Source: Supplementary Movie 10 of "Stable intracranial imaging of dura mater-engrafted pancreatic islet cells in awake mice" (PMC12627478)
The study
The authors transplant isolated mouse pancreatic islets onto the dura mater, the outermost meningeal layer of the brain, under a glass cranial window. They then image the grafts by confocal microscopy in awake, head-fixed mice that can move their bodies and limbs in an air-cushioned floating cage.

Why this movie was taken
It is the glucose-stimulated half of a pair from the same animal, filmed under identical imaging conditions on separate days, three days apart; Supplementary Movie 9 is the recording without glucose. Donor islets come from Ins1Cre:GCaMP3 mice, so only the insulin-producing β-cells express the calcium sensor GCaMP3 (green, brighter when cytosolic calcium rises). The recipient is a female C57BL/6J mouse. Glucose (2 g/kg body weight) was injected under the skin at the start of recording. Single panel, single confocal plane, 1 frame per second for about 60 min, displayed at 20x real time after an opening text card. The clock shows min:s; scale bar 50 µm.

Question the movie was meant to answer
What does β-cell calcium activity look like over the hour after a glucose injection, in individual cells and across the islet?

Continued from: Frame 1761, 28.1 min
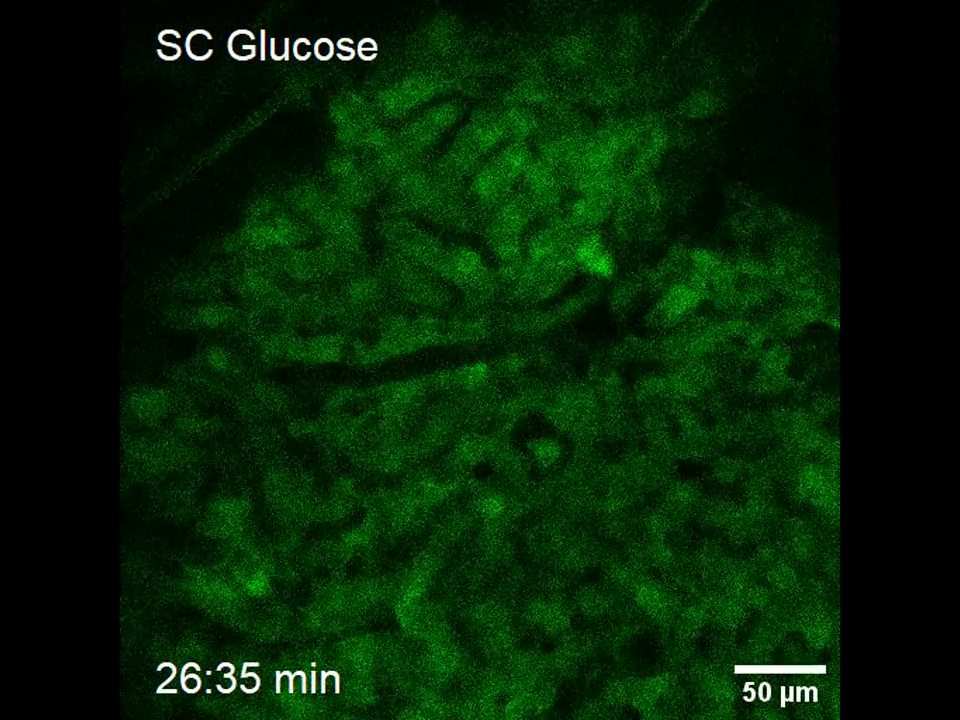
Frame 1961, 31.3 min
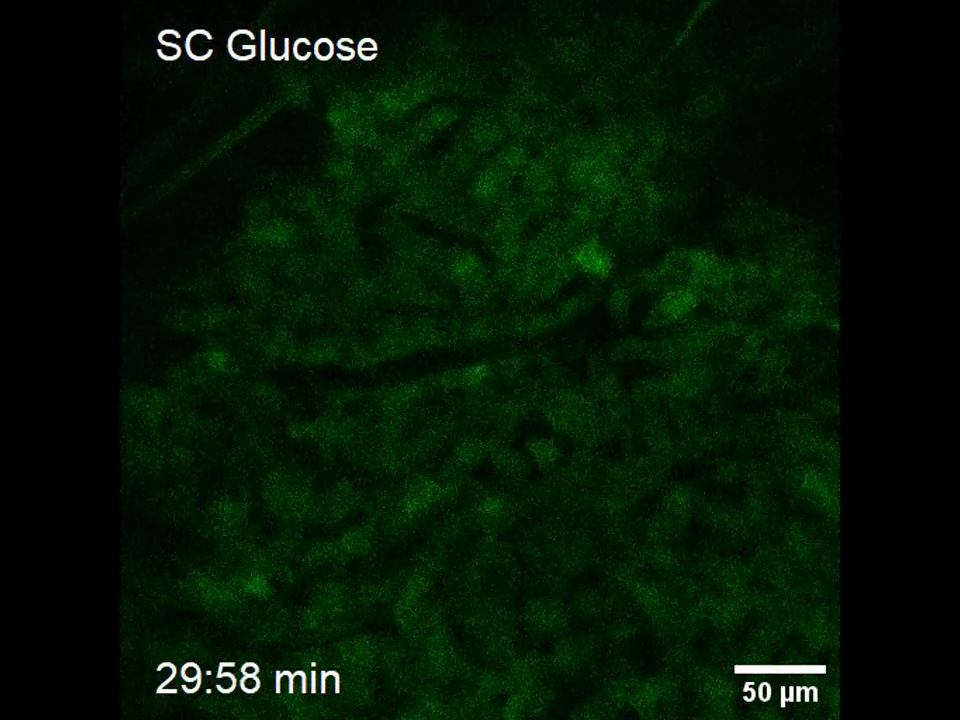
The β-cell network completes another rest and burst, then drops again by 29:58, so half an hour after injection the calcium signal is still rhythmic. GCaMP3 falls between 26:35 and 27:10, is lowest near 27:45, rises on both sides of the channel by 28:20 and stays high through 29:23. The last three falls are about 2 min 55 s apart, and this active phase lasted about 100 s. The tissue is in place at 29:58, so that dimming is repolarisation and not lost focus.

Each fall takes about half a minute, as expected if KATP reopening lets coupled cells repolarise together. Both sides reach half their rise within seconds, with only the far-edge cluster trailing by about 15 s. One β-cell across the channel flares at 27:03–27:10 among falling neighbours and is quiet by 27:45. It sits where a cell flared just before the previous burst, so it is probably excitable enough to fire outside the shared phase at either end.

The margin's outer-corner cluster recovers at 26:42 from its brief dip, then falls with the rest and stands out again throughout the new burst. Its calcium therefore varies within a burst, while the rest of the margin holds its plateau.

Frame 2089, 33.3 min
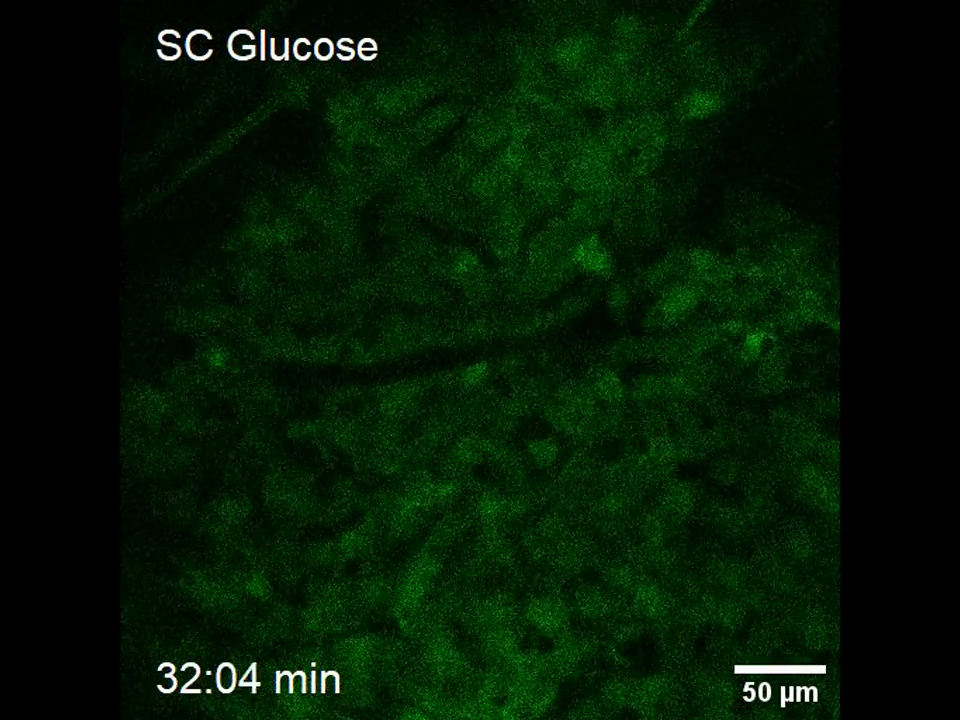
The β-cell network rests, fires an aborted burst and then starts again. GCaMP3 is low from 30:19 to 30:54, rises on both sides of the channel from 31:01, reaches a modest peak at 31:22 and is back near rest across most of the plane by 31:43. The active phase lasted only about 17 s at half height, where earlier ones lasted 70–110 s. The burst began about 3 min 10 s after the last, so the rhythm fired on time but the plateau was not held. Early repolarisation, through KATP or calcium-activated potassium channels, could end it. The tissue jogged by less than 1 µm at the peak and its structures stayed sharp, so loss of focus does not explain the fall, although movement may accompany whatever ended the burst.

The patch at the margin's other end does not take part in the early shutdown. It rises with the burst, stays bright through 31:43 and 31:57, and is still on at 32:04, so this group can stay depolarised while the main network repolarises and is probably weakly coupled to it.

A second rise has begun by 32:04, slightly ahead across the channel and only just starting on the margin side. It comes less than a minute after the first, which suggests that the aborted burst left the metabolic drive for firing largely unspent.

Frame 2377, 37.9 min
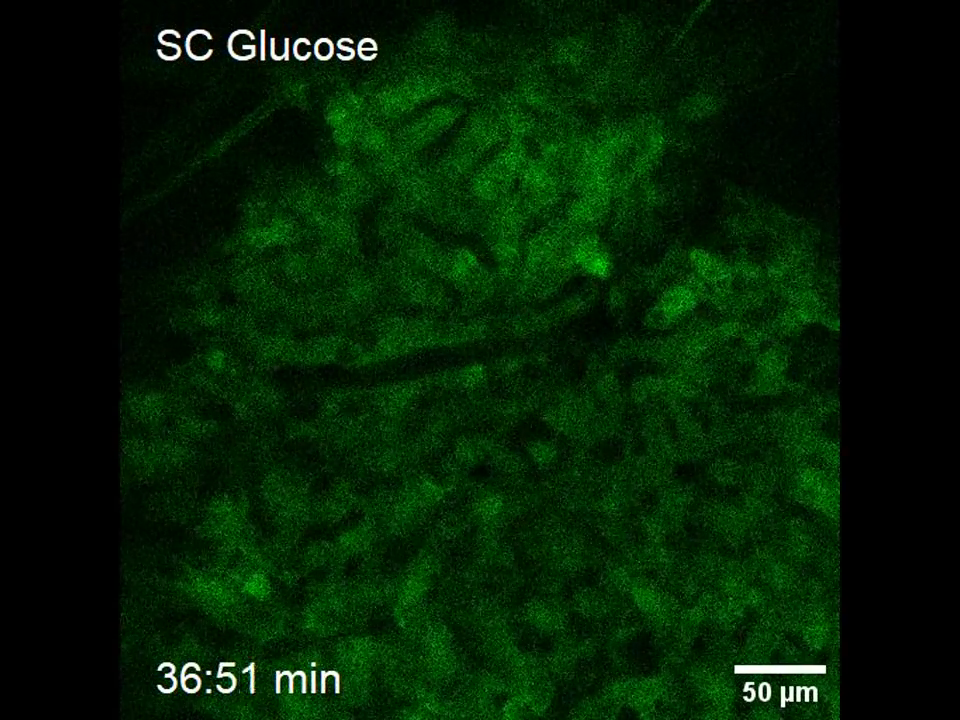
The β-cell network completes the burst that followed its aborted one, rests and fires another strong, sustained burst. GCaMP3 climbs from 32:04, is high through 33:07 and on the margin side still at 33:42, falls by 34:03, stays low through 34:52, rises by 35:20 and peaks around 35:45–36:20. At 36:51 it has sagged but remains well above rest, more than 100 s into the active phase.

The first of these bursts lasted about 90 s, normal for this graft, although it began less than a minute after the aborted one. A short burst therefore probably consumed little of whatever ends a normal plateau, so the network could fire again soon. The next burst starts about 2 min 55 s later, so the usual interval is restored, and KATP-driven timing appears to reset from the full burst.

Margin-side β-cells lead again at 35:06, with those across the channel about 6 s behind and the far-edge cluster about 20 s behind. One β-cell across the channel flares at 34:52 among quiet neighbours and no longer stands out by 35:20. It is in the same place as the cell that fired early before previous bursts, which strengthens the idea of a locally excitable cell.

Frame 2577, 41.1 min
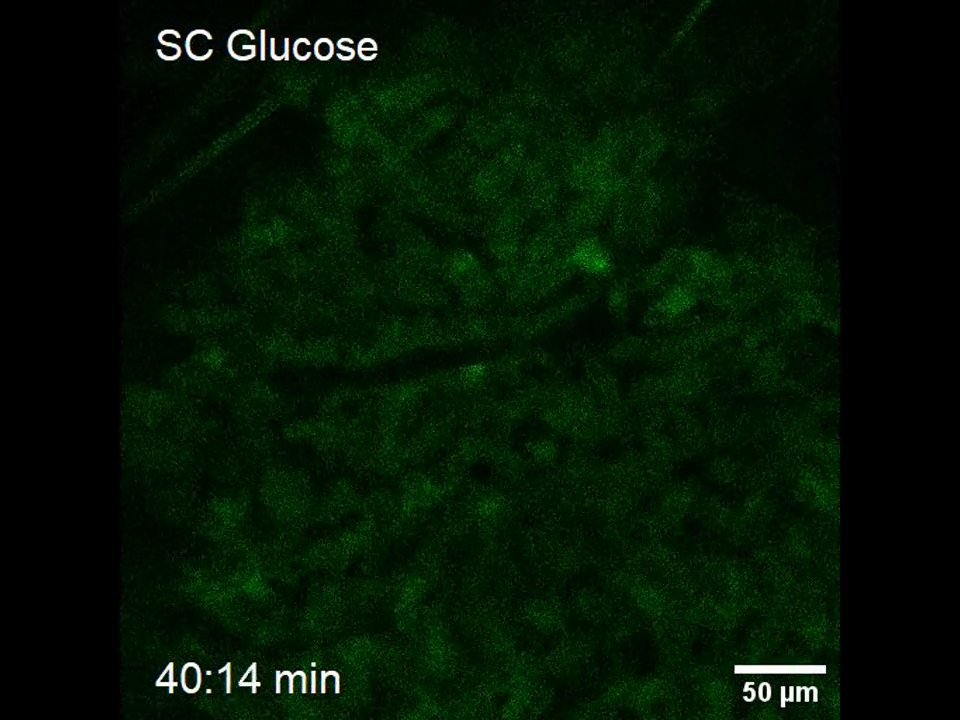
The β-cell network repolarises, rests and fires another burst, and is down again by 40:14, so 40 minutes after injection it still pulses without holding a plateau. GCaMP3 falls by 37:26, stays low at 38:01, is high on the margin side by 38:36, peaks around 39:04 and falls on the margin side at about 39:40. This burst starts roughly 3 min 5 s after the last and lasts about 85 s, and the two falls are about 2 min 45 s apart. If glucose is still raised, it is not visibly slowing the rhythm.

β-cells across the channel are only moderately bright at 38:36, about 12 s behind, and strengthen through 39:39; they also shut down about 12 s later. By 39:39 the margin's outer-corner cluster, already bright at 38:36, has begun to fade, while cells nearer the channel's end stay high a little longer. The leading region therefore has its own internal order, perhaps because the corner cells are more excitable and connexin 36 coupling passes each change on with delay. The bright group at the channel's end again remains visible in both troughs.

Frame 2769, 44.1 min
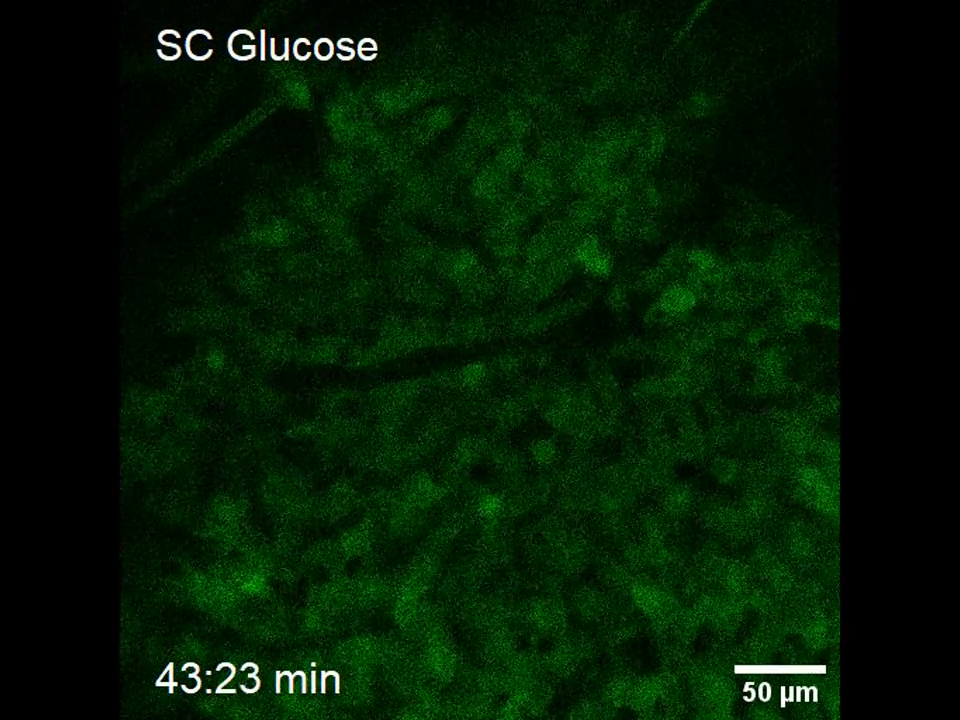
The β-cell network fires another burst, its longest yet, and the order of recruitment inside the leading region is visible. GCaMP3 is low at 40:14 and 40:49. At 40:56 the outer-corner cluster brightens slightly and fades again by 41:03, a small false start, while the patch at the margin's other end switches on and stays on. At 41:10 β-cells in the middle of the outer margin follow, and by 41:17 the corner cluster is bright too, while margin-side β-cells next to the channel and nearly all those across it are still dim. By 41:52 both sides are high, and calcium peaks around 42:20. Recruitment therefore probably starts along the outer margin and moves inward over about 15–25 s through connexin 36, although cells with different thresholds switching on in sequence would look similar.

Repolarisation follows the same direction: the margin side has mostly fallen by 43:23, while β-cells across the channel trail by 6–8 s and keep more signal.

This burst starts roughly 3 min after the last but lasts about two minutes, so the falls are about 3 min 40 s apart. A longer plateau is what prolonged KATP closure would give, but one such burst, 43 minutes after injection, does not establish a shift.

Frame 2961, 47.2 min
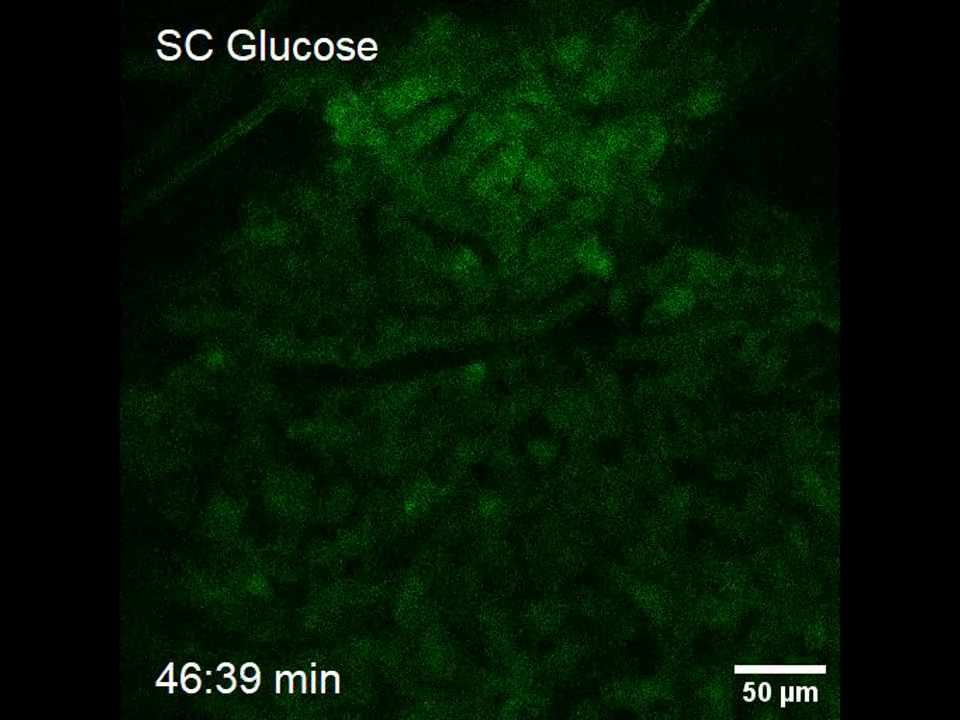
The β-cell network rests and fires again, then shuts down early and unevenly. GCaMP3 is lowest at 44:33, rises on both sides of the channel by 45:01 with no clear leader and peaks around 45:36. This active phase lasts only about 70–80 s. A β-cell cluster toward the far edge, usually the last to fall, drops first, by about 45:45; the margin side then falls at about 46:08 and most of those across the channel within the next 10 s. By 46:18 both sides are well down.

The outer margin then fires again alone: at 46:32–46:39 it is clearly raised while β-cells across the channel and beyond its end stay near rest. The patch at the margin's other end dips and comes back at the same time. The tissue remains sharp and displacement is under 1 µm, so this is probably a local burst in a more excitable region that fails to recruit the rest through connexin 36.

The order of turning off is thus not fixed, and turning on and turning off probably do not follow one travelling wave. This burst started about 3 min 40 s after the last, mainly because the previous active phase was so long; that alone does not point to glucose.

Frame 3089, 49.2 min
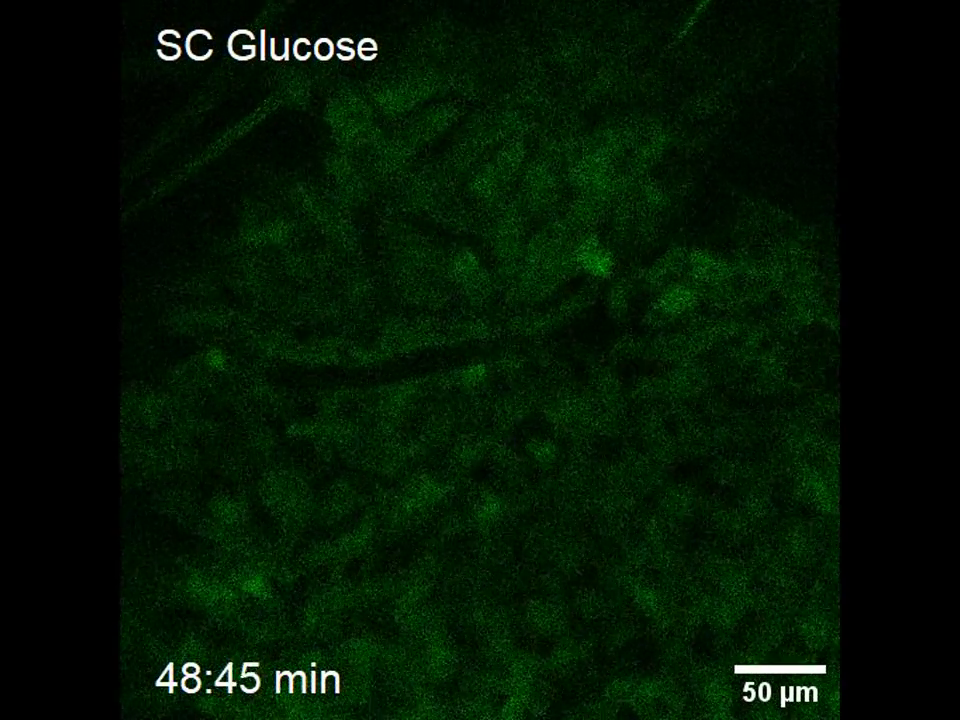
The outer margin's local burst fails, and the β-cell network then fires a full burst sooner than usual. GCaMP3 on the margin side is raised at 46:39, back near rest by 46:46–46:53, and rises again at 47:00, this time strengthening through 47:21 and staying high through 48:03. Across the channel β-cells are near rest until 47:07, are rising by 47:21, about 20 s behind the margin, and are strong from 47:42 to 48:03. They fire only about 2 min 25 s after their last burst, which had been short.

The margin thus made one failed and one successful attempt, each starting on its own side. Weak connexin 36 coupling to unready cells would explain the failure, and recovery of the far side from its KATP-mediated rest would explain why the second attempt spread. An early, shorter burst followed by an early restart also suggests that burst length helps set the next interval.

The full active phase lasts about 75–80 s, so it is not unusually long. The margin falls first, at about 48:20, with those across the channel 10–15 s later, and far-edge clusters stay brighter until most fade by 48:45.

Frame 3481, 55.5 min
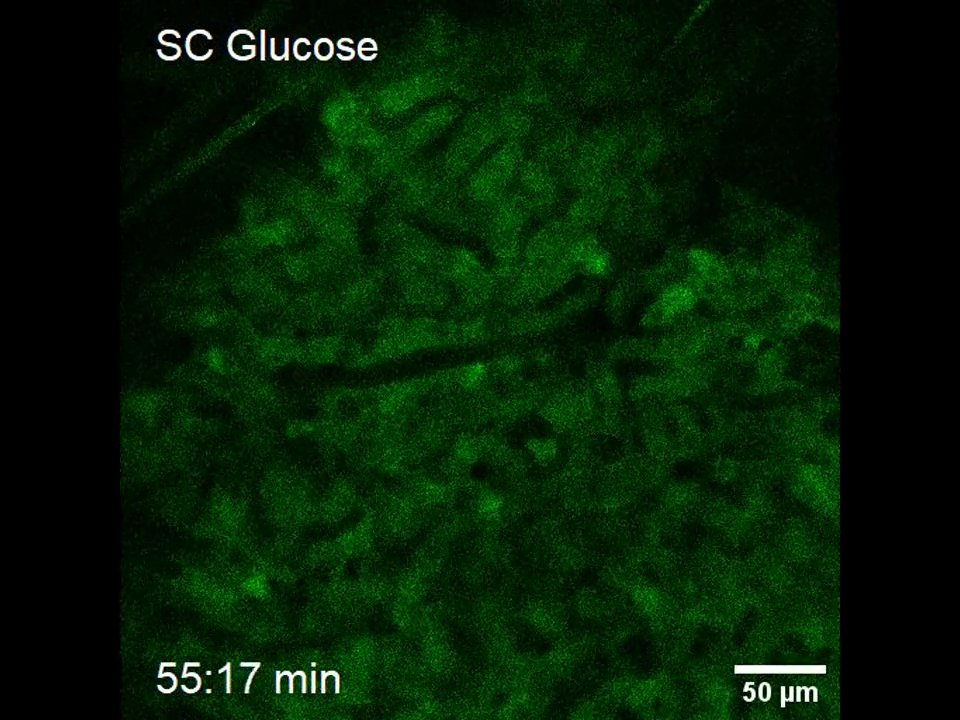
The β-cell network fires three times in this interval: a weak, short burst, a full one and another full one, so 55 minutes after injection it still oscillates instead of holding calcium high. GCaMP3 rises at about 49:48, lasts only about 30 s and barely reaches the far-edge cluster. It falls by 50:23, then the outer margin restarts at 50:37, fully 20 s before β-cells across the channel, and this burst lasts until about 52:20. The patch at the margin's other end stays on across the gap, as it did through the aborted burst near 31:30, so it again appears loosely coupled. Weak recruitment of the far side may be why the first attempt was not held.

By 52:29 the margin side has largely dropped, while clusters far across the channel stay brighter; both are low from 52:57 to 53:25. The outer margin makes a brief false start at 53:32, fades by 53:39 and switches on properly from 53:46. β-cells across the channel are rising by 54:07, about 13 s behind, and the far-edge cluster strengthens only through 54:28. By 55:17 the margin side is beginning to fade. Leading is thus usual for this region, with exceptions, and fits an excitable group weakly coupled to the rest.

The last two full falls are about three minutes apart, so the basic cycle is unchanged.

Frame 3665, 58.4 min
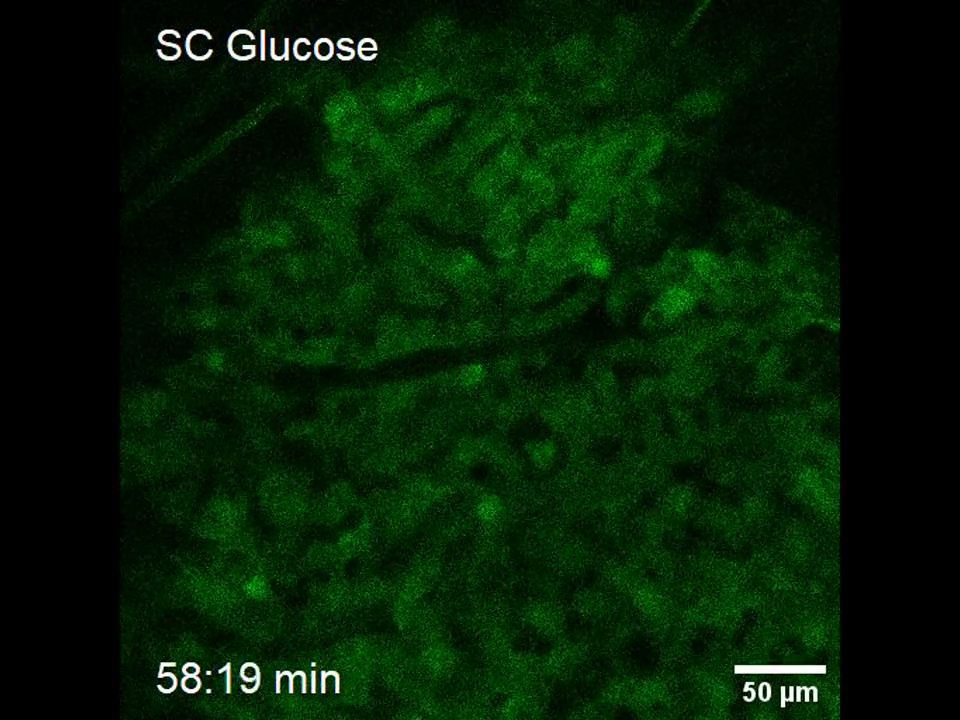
The β-cell network repolarises, rests and fires again, so 58 minutes after injection it is still pulsing. GCaMP3 falls across the graft between 55:17 and 55:52, is lowest at 56:20, starts to rise by 56:48, stays near its peak from about 57:30 to 57:51 and has sagged slightly by 58:19. This burst starts about three minutes after the last, the usual interval.

The two sides of the channel reach half their rise within seconds of each other, and even the far-edge cluster follows by only about 7 s, so this burst recruits the graft almost together. Good coupling or a shared, well-recovered metabolic state would both fit. The patch at the margin's other end leads by about 5 s, at 56:48, and had also shut down a few seconds before the margin in the previous burst, so it is often early at both transitions.

The rhythm probably reflects recurrent KATP closure and reopening shared through connexin 36. Because it was present within the first minutes, this recording alone cannot show that glucose caused or changed it; that needs the comparison without glucose.

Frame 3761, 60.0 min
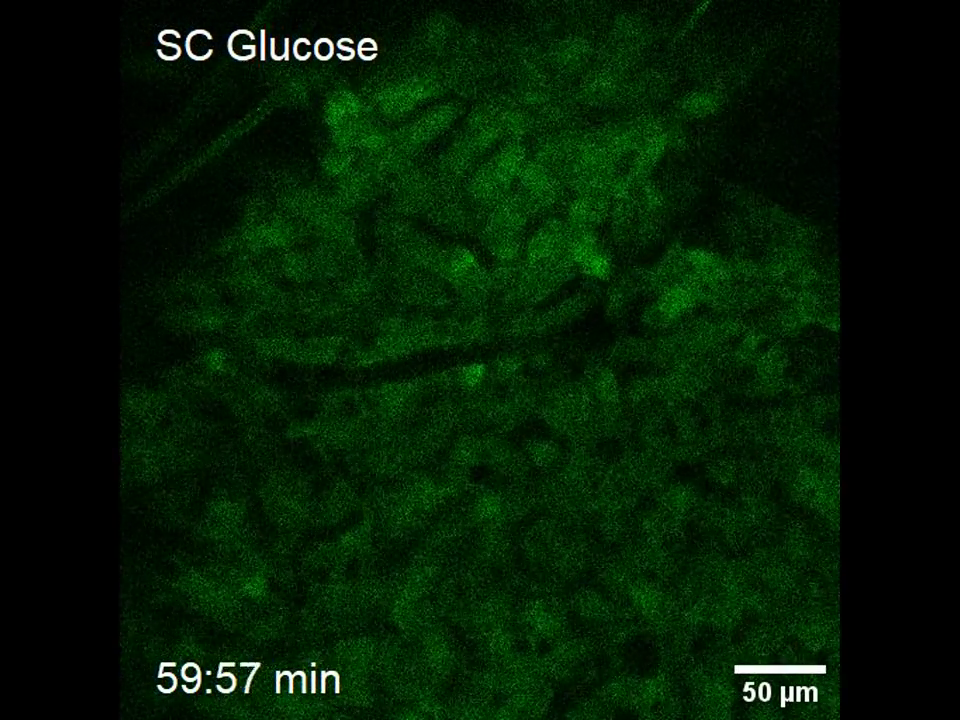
The β-cell network repolarises, rests and has started another burst when the hour ends, so it is still oscillating. GCaMP3 drops across most of the graft between 58:19 and 58:40 and is near its lowest by 59:29. β-cells between the channel and the margin then switch on within 14 s, clearly raised at 59:43, while those across it start about 5 s later and remain weaker at 59:57. This burst starts about three minutes after the last, matching the usual interval. Slight tissue movement would not readily explain so regional a rise.

The bright group at the channel's end again persists through the trough and strengthens with its neighbours, fitting high sensor signal plus shared firing.

Over the hour, then, the graft shows repeated network-wide calcium pulses with a frequent but variable margin-side lead, probably from recurrent KATP closure and uneven connexin 36 coupling. Active phases lengthened from about 70 s in the first complete burst to about 90–110 s in the next several, as more glucose would predict, then became more variable after about 31 minutes, with two aborted bursts. Insulin secretion probably pulses too, but was not measured, and without the paired recording none of this can be assigned to glucose.

